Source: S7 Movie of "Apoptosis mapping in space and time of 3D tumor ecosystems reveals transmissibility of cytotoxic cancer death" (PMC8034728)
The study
The authors grow human cancer cells in 3D collagen gel inside microfluidic chips ("tumor-on-chip"), alone, with T cells or with cancer-associated fibroblasts, with or without doxorubicin. They film them and use their software, STAMP, to measure apoptotic death in time and space.

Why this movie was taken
It is a representative STAMP output video. A single panel shows a transmitted-light view with software marks drawn on it. Cancer cells were pre-stained red (CellTrace Yellow) for detection and tracking; a green caspase-3/7 reporter signals apoptosis. Neither fluorescence is visible in the two frames seen. The marks are not explained in the paper: magenta/blue squares and blue lines are probably cell positions and tracks, and green circles probably detected deaths. The caption does not give cell line or treatment; 71 frames at the study's hourly imaging fits the 72 h breast cancer (MDA-MB-231) films better than the 48 h lung cancer (IGR-Pub) films, but this is unsure. No clock or scale bar is printed.

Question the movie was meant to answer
Where are the cancer cells over time, and where and when does the software detect apoptosis?

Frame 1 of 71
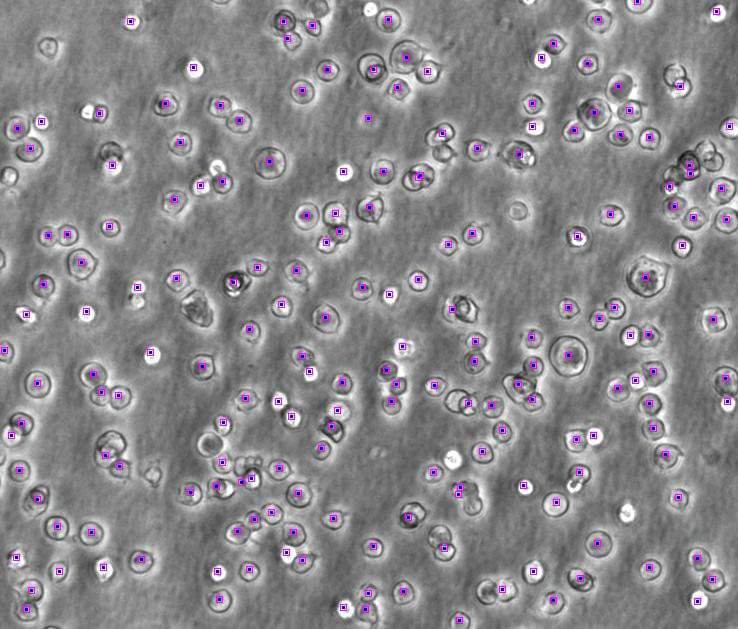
Human cancer cells are suspended in a collagen gel, a stand-in for tumour stroma. The same field appears in the paper's fluorescence film of MDA-MB-231 breast cancer cells with doxorubicin, so these are treated cells. Doxorubicin poisons topoisomerase II, and the resulting DNA damage would usually kill over many hours rather than at once. When a cell commits to apoptosis, caspases 3 and 7 dismantle it from within, and their activity switches on the reporter. The experiment follows each cell's position and asks where and when this happens.

At this first time point the cells are nearly all round and well dispersed, singly or in small contact groups, as expected soon after embedding, before they have pulled on the matrix. Small pointed protrusions on some cells may be first attempts at adhesion, or blebs. The population is uneven in size; the few very large cells could be polyploid, which is common in cancer lines. Small, very bright bodies may be condensed cells or simply cells lying at another depth. Squares, probably detected positions, sit on most cells; the few pale, unmarked rings carry little or no CellTrace, so they could be weakly stained cells, dead ghosts or another cell type. No death circles appear, and no cell yet shows clear reporter signal.

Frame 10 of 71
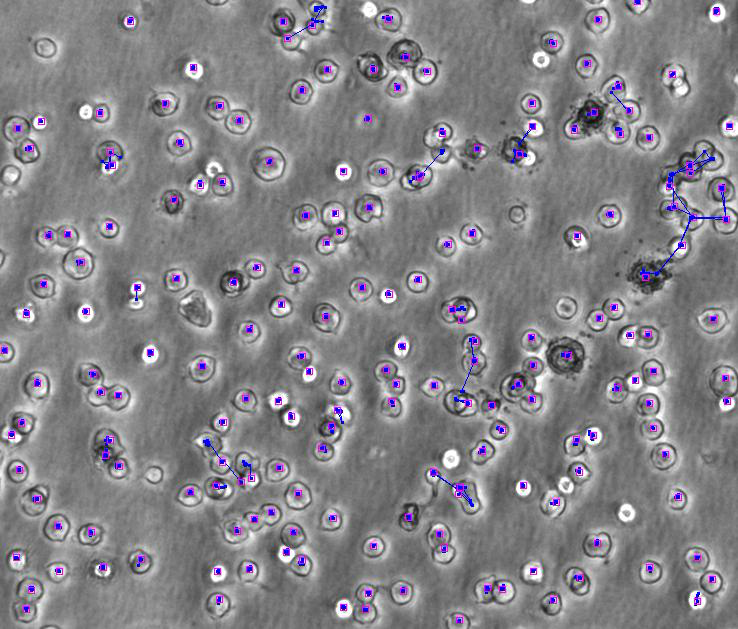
Several doxorubicin-treated cells have begun to die, one after another, and the very large cells are hit conspicuously. The giant cell below the right-hand cluster was blebbing by frame 3 and ringed by fragments by frame 4. Another granulates and breaks up by frame 9, and a third turns dark, rough and debris-ringed only at frame 10. A few more ordinary cells fail in the same window, including one below centre by about frame 6. This blebbing and fragmentation fits apoptosis, in which caspases activate ROCK1 and actomyosin contraction tears at the cell surface. The size of the giants suggests polyploid cells with damaged or unstable genomes, but that is a guess. The remains persist, so nothing is clearing them.

No death circles mark these cells, because the caspase reporter lags the collapse: in the fluorescence record only the first giant and the small cell below centre carry a few reporter specks by frame 10.

Most survivors stay round and in place, which weakens the reading of early points as adhesion. Long track lines jump between neighbouring cells, probably identity swaps rather than migration. One small, faintly stained cell has lost its square and become a pale ring, perhaps through dye loss.

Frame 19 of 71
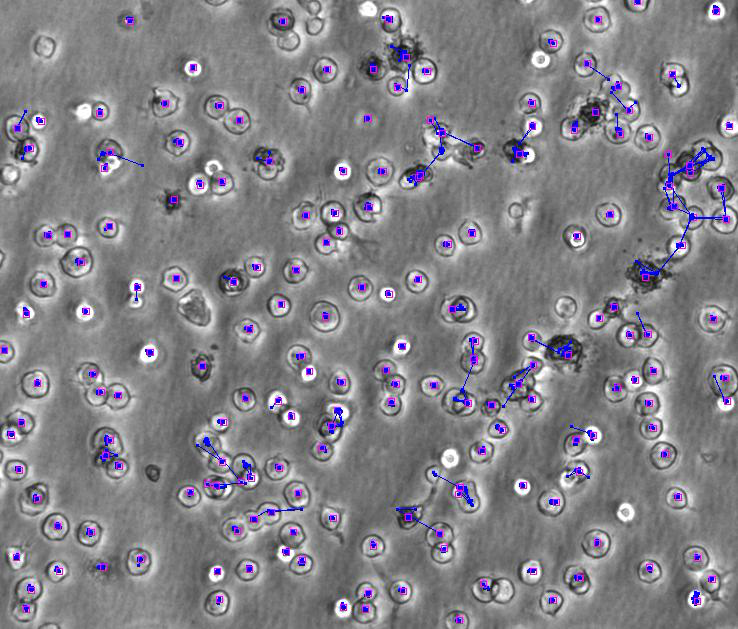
Death is spreading cell by cell rather than in a synchronized wave, with each cell staying intact for a long time and then failing fast. The giant cell that darkened at frame 10 collapses into a lopsided, dense mass by frame 13, and another giant near the top breaks into spiky fragments at frame 11. A large cell still smooth at frame 15 is granular by 17 and lobed by 19; a more ordinary-sized cell is intact at 18 and fragmented at 19. This fits an all-or-none caspase switch, with cells probably crossing threshold at different times.

The software now makes its first two death calls. It circles the lopsided giant at frame 14 and the spiky giant at frame 18, four and seven frames after they visibly failed. In the fluorescence record both had just begun to fill with caspase-reporter signal, so the calls follow the reporter, and the reporter follows the collapse. Other broken cells, still dim, go uncircled.

At least two large cells remain intact, so size is not decisive. An unmarked pale ring shrinks to a dark body by frame 15, so it was not a dead ghost. A few survivors extend pointed processes, perhaps gripping collagen. Three intact-looking cells lose their squares, probably through dye loss.

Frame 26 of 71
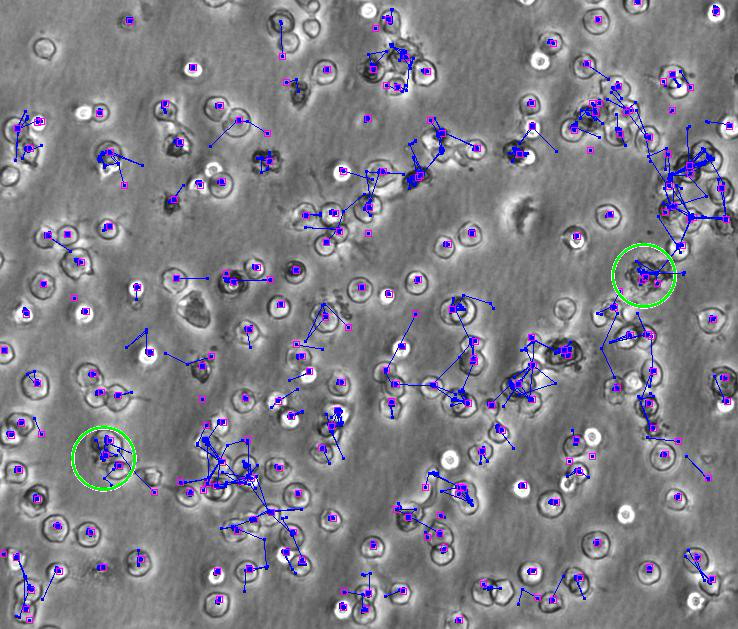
The cancer cells keep dying one at a time, and the software's death calls now come steadily, about fifteen between frames 20 and 26. They come well after the cells fall apart: the circles, mostly lasting one frame, fall on bodies already dark or fragmented. The giant cell that was blebbing by frame 3 is circled only at frame 26, over 20 frames later. Some remains are circled two or three times, so circles count neither onsets nor unique deaths. In the fluorescence record the circled bodies carry caspase-reporter signal that has built up over several frames, so slow reporter accumulation explains most of the delay. What limits it, substrate entry, cleavage or DNA binding, is not shown.

Fresh deaths go uncircled. A smooth cell in the upper left is dark and rough by frame 23, and another upper cell shrinks to a dark remnant around frame 25. A large cell left of centre sheds debris at frame 26 but keeps its outline and shows no clear reporter, so it may be blebbing rather than dying.

One survivor has lost its pointed process and rounded up, so its grip was reversible. Lengthening tracks and squares on empty gel probably reflect detection errors, since the cells themselves barely move.

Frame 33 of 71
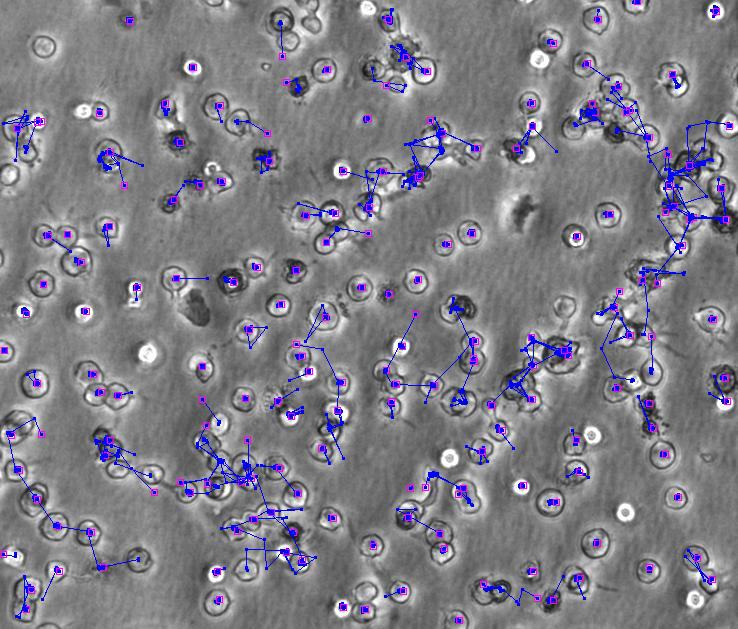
The cancer cells keep crossing into death singly, compact cells are now dying too, and some older corpses begin to balloon. A small, bright cell near the centre, smooth through frame 29, is a dark, speckled remnant by frame 31, so it was an intact cell rather than debris. Two neighbours near the lower edge turn dark and rough by frame 33, uncircled.

Calls need not wait for breakup: a condensed but still round cell left of centre is circled at frame 28, soon after its reporter appears, and roughens only afterwards, consistent with caspase activity preceding disintegration. A bright cell lower left of centre scatters into a granular patch by 28 and is circled at once. The upper giant is circled twice.

Smooth outlines can mislead. The remnant of the ring that shrank by frame 15 swells into a pale, round ball by 28, strongly reporter-positive, and is rightly circled at 32. A corpse left of centre, fragmented at 19, pushes out a smooth pale bulge from frame 30 while its reporter stays bright. Both fit ballooning as uncleared apoptotic cells turn to secondary necrosis [PMC5216131].

Two large cells do recover. The debris-ringed one is round again by about frame 30, and an upper-left one sheds a fringe at 28, then is smaller and smooth. They probably blebbed transiently; neither divides.

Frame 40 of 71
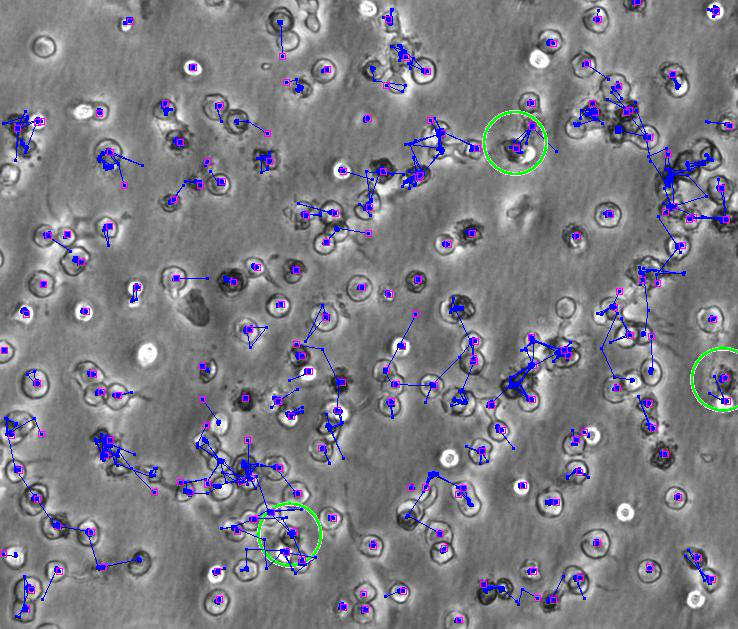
Ordinary-sized cancer cells are now failing in quick succession, still each on its own schedule: about sixteen darken between frames 34 and 40, roughly twice as many as in the seven frames before. The right-hand cell of a central pair is smooth at frame 35, rough by 36 and dark and jagged by 40, while its partner stays smooth, so death does not simply pass to a neighbour. Another cell just below stays smooth through frame 39 and is dark at 40; one at the lower right is smooth through 38, crenated at 39 and dark at 40. Both shrink, as expected when apoptotic cells lose potassium, chloride and water.

Death calls continue, with three at frame 40, on cells or clusters already altered, so they partly reflect a backlog. One is a cell at the right edge, dark since about frame 26, which turns grainy as its reporter jumps within a single frame; a breakdown of its membrane is a likely cause. The small body circled at frame 34 looks bright and compact, but it had condensed by about frame 31 and its own caspase reporter rises steadily, so the call is real.

One survivor near the lower centre appears to have extended a thin process, so some cells still remodel their shape.

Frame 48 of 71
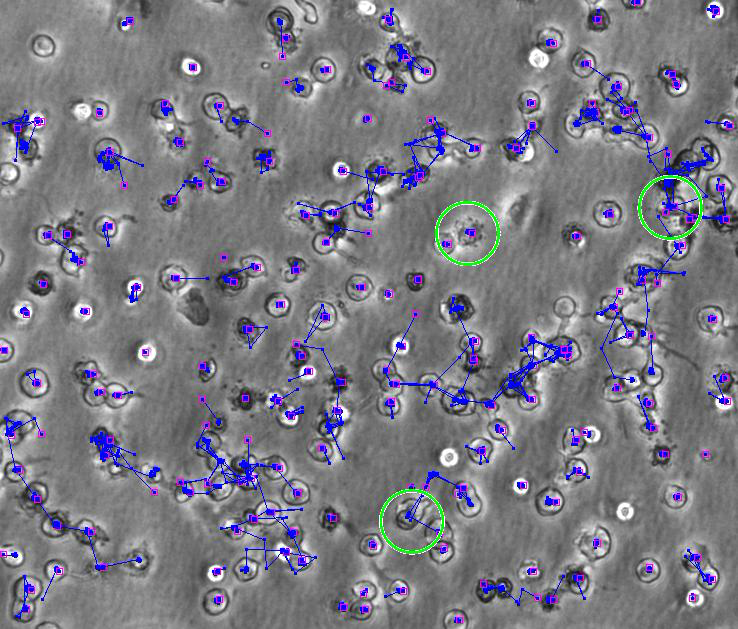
The cancer cells keep entering death one by one, and one corpse now loses its contents. The central-pair cell that darkened by frame 37 stays dark and jagged through frame 47, then is a pale, grainy ghost at frame 48. In the fluorescence record it loses over a third of its CellTrace in that one step while its caspase reporter roughly doubles, and its partner stays sharp, so a focus shift is unlikely. This fits secondary necrosis, in which uncleared apoptotic cells finally rupture and leak; the open membrane may also let reporter dye reach the DNA. It is circled only now, about 11 frames after darkening, so this call tracks late breakdown rather than commitment. Other corpses stay dark for longer, so rupture timing varies.

New cells also fail. A smooth cell near the top edge is dark by frame 42 and one at lower centre by 44, and a cell in a left-hand pair breaks up at 42–43 beside an intact partner; several others roughen by frame 48. The frame-43 burst of five calls includes bodies already altered.

On the right, a stained, reporter-negative survivor sends a long, thin process into the gel, probably gripping collagen, so some cells keep a working cytoskeleton.

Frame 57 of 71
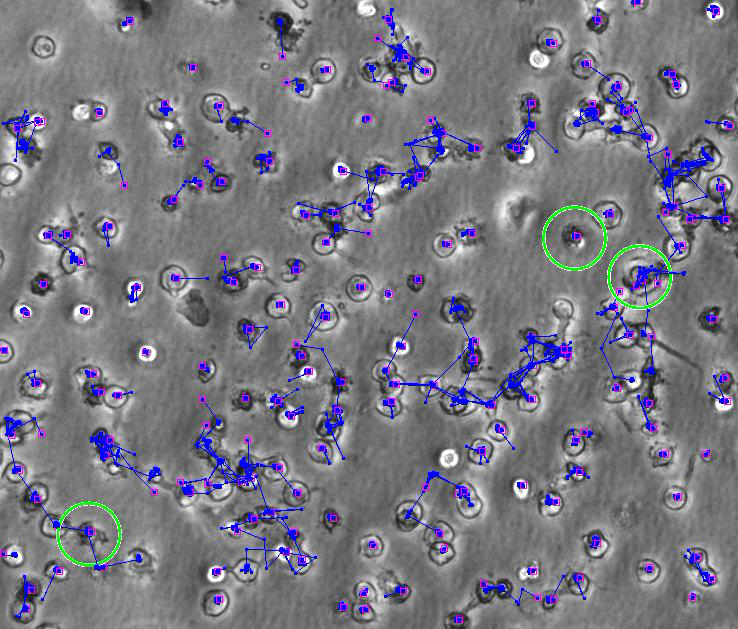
The gel now shows corpses breaking down alongside new deaths. A spiky, dark remnant at the lower right, its caspase reporter rising since about frame 53, is circled at 55; at 57 it abruptly becomes a pale, rounded ghost that has lost its CellTrace and is filled with reporter. That is leakage after uncleared apoptosis, and here the call comes two frames before it. The giant below the right-hand cluster is different. Its dense body already sat inside a broad, swollen ring by frame 50, and it still holds dye and reporter when it is circled again at 57, so it is swelling rather than emptying. Other circled corpses stay dark.

Fresh commitments continue singly. A cell near the right edge, intact at frame 51, is dark and knobbly by 53, uncircled; another near the top darkens by 54. A large upper-left cell blebs at 51, is dark and rough by 53 and has condensed by 57. Two small, bright bodies disappear by about frame 54, through lysis or by leaving focus.

The survivor's long process on the right persists, so that cell probably keeps its hold on the collagen.

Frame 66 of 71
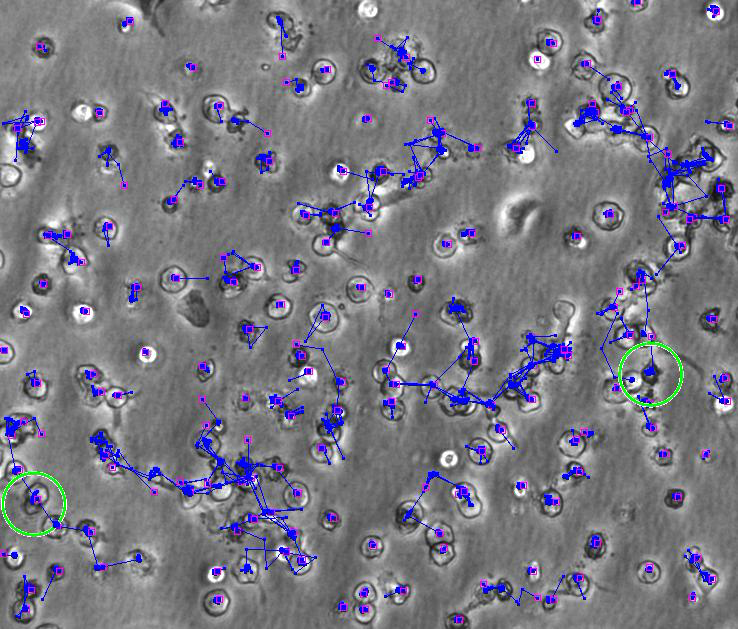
Cancer cells are still committing to death singly this late, while older corpses lose their contents. Near the lower right, a cell smooth at frame 61 is small and dark by 63, so the visible failure takes no more than two frames, and it is not circled. In the right-hand cluster, a cell smooth at 60 is dark by 62 and begins to gain reporter by 66. A small, bright cell near the lower left is smooth through 63 and shrunken and dark at 64.

The pale ring near the upper left shrinks and darkens at frames 65–66, so it was probably a living cell. It shows no CellTrace, and it had already gained a square at frame 58, well before it shrank, so shrinkage did not make it detectable; its reporter is only a trace at 66.

The large corpse near the top edge pales at frame 64, losing its CellTrace as the caspase reporter floods it, yet draws no new circle, so leakage and calls need not coincide. The swollen giant below the right-hand cluster collapses around a dense body that still holds dye, so it had not emptied. Of five calls at 65, several fall on already altered cells.

The survivor's long process is thinner by 66 but still attached.

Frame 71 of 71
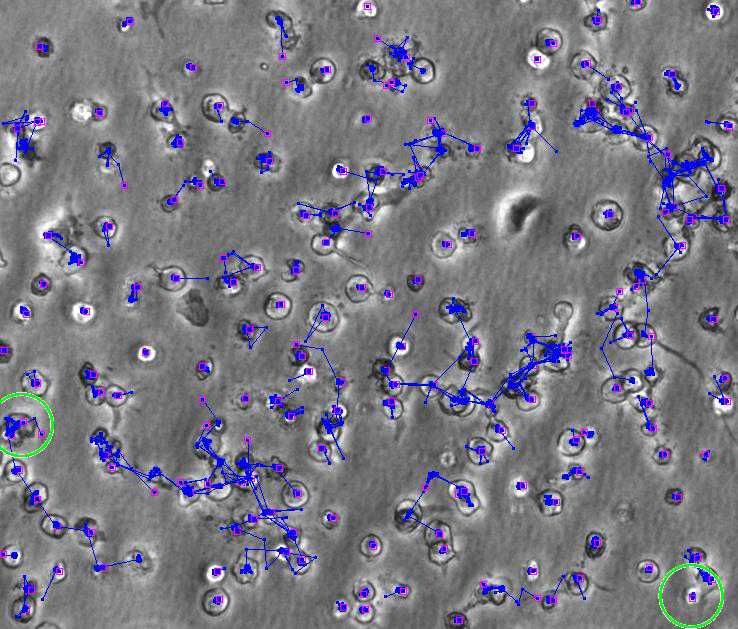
The cancer cells are still committing to death singly when the movie ends. One at the left edge is smooth through frame 67, rough at 68 and dark by 69; a smooth cell below centre follows the same course over the same frames; and a lumpy left-hand cell condenses by 68. None of the three is circled. A small corpse near the lower left, dark for only about three frames, swells and pales at 67–68 as its caspase reporter surges, and is circled then, so rupture can follow condensation quickly. The left-hand clump circled at 71 was already rough.

The survivor's long process on the right is distinct again, so its thinning at 66 was probably focus, not retraction. Another smooth cell, left of centre, now shows a thin process, so some cells keep a working cytoskeleton.

Overall, death is dispersed and asynchronous, with many smooth cells remaining. By one morphological measure about half the initially stained cells (81 of 164) have darkened, against about a fifth (27 of 149) in the paper's untreated MDA-MB-231 film. Doxorubicin therefore probably causes much of this death, though that is one field each. The circles undercount and usually lag visible failure.

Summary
Doxorubicin-treated MDA-MB-231 cells held in collagen each run their own path to death, which fits an all-or-none caspase switch crossed at different times. The treatment is known because the same field appears in the paper's fluorescence film. At frame 1 nearly all cells are round and smooth. Very large cells are over-represented among early failures, beside a few ordinary ones; one giant blebs by frame 3. Ordinary cells then follow singly, fastest around frames 34–40, and new deaths continue to frame 71. Where onset is clear, a smooth cell becomes dark, rough and often smaller within about one to three frames, roughly hours if imaging was hourly. This fits apoptotic shrinkage and blebbing driven by actomyosin contraction. The caspase reporter typically becomes strong about seven frames later. Remains mostly persist, so no efficient clearance is visible; from about frame 28 some corpses balloon, and later several pale abruptly as CellTrace leaks out and reporter surges (secondary necrosis). Many cells still look intact at the end, and a few extend long processes. They hardly move.

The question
Cancer cell positions are clear from frame 1: cells are dispersed singly and in small groups and stay nearly in place. The lengthening tracks mostly jump between neighbours (frames 40 and 71), so they are poor evidence of migration. The software first calls a death at frame 14 and again at 18, both on giants already broken, then makes 93 calls at about 77 places, scattered across the field, by frame 71. Nearly all calls coincide with caspase-reporter signal in the fluorescence film, so most mark real apoptosis. They lag visible collapse, seven places are called two to four times, and many visible deaths go uncircled, so calls give neither onset times nor total deaths. By one morphological measure 81 of 164 stained cells have darkened by the end, against 27 of 149 in the untreated film, so doxorubicin probably drives much of the death; each is a single field.

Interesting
1. The giant cells fail early: by frame 19, 5 of the 12 largest stained outlines are dark, against 7 of 165 others. I am fairly sure of the bias, though some large cells survive to the end, and unsure of the cause. It is surprising, because polyploid giant MDA-MB-231 cells have been linked to doxorubicin resistance [PMC9960874]. A large cell is also among the first to die untreated, so the bias may not need the drug. Measure DNA content and γH2AX, then compare survival by size, with and without doxorubicin.

2. The reporter often rises in two steps: dim in a condensed corpse, then a sudden jump as it pales, as in the central-pair cell at frame 48 and the lower-right corpse at 57. Rupture may let dye reach DNA, or dense corpses may hide the light. The pattern is fairly sure in several cells, its cause unsure. Add a membrane-impermeant DNA dye, and remove gasdermin E (DFNA5), which drives this lysis in other cells [PMC5216131].

3. Some survivors grow long processes while their bodies stay put, as on the right at frames 57 and 71, where the cell is stained and reporter-negative. They may probe or anchor in a matrix too dense to cross. Some untreated cells spread more broadly by the end, so the drug may also limit spreading. The processes are fairly sure, their role a guess. Image actin and collagen, block β1 integrin or matrix metalloproteinases, and vary gel density.

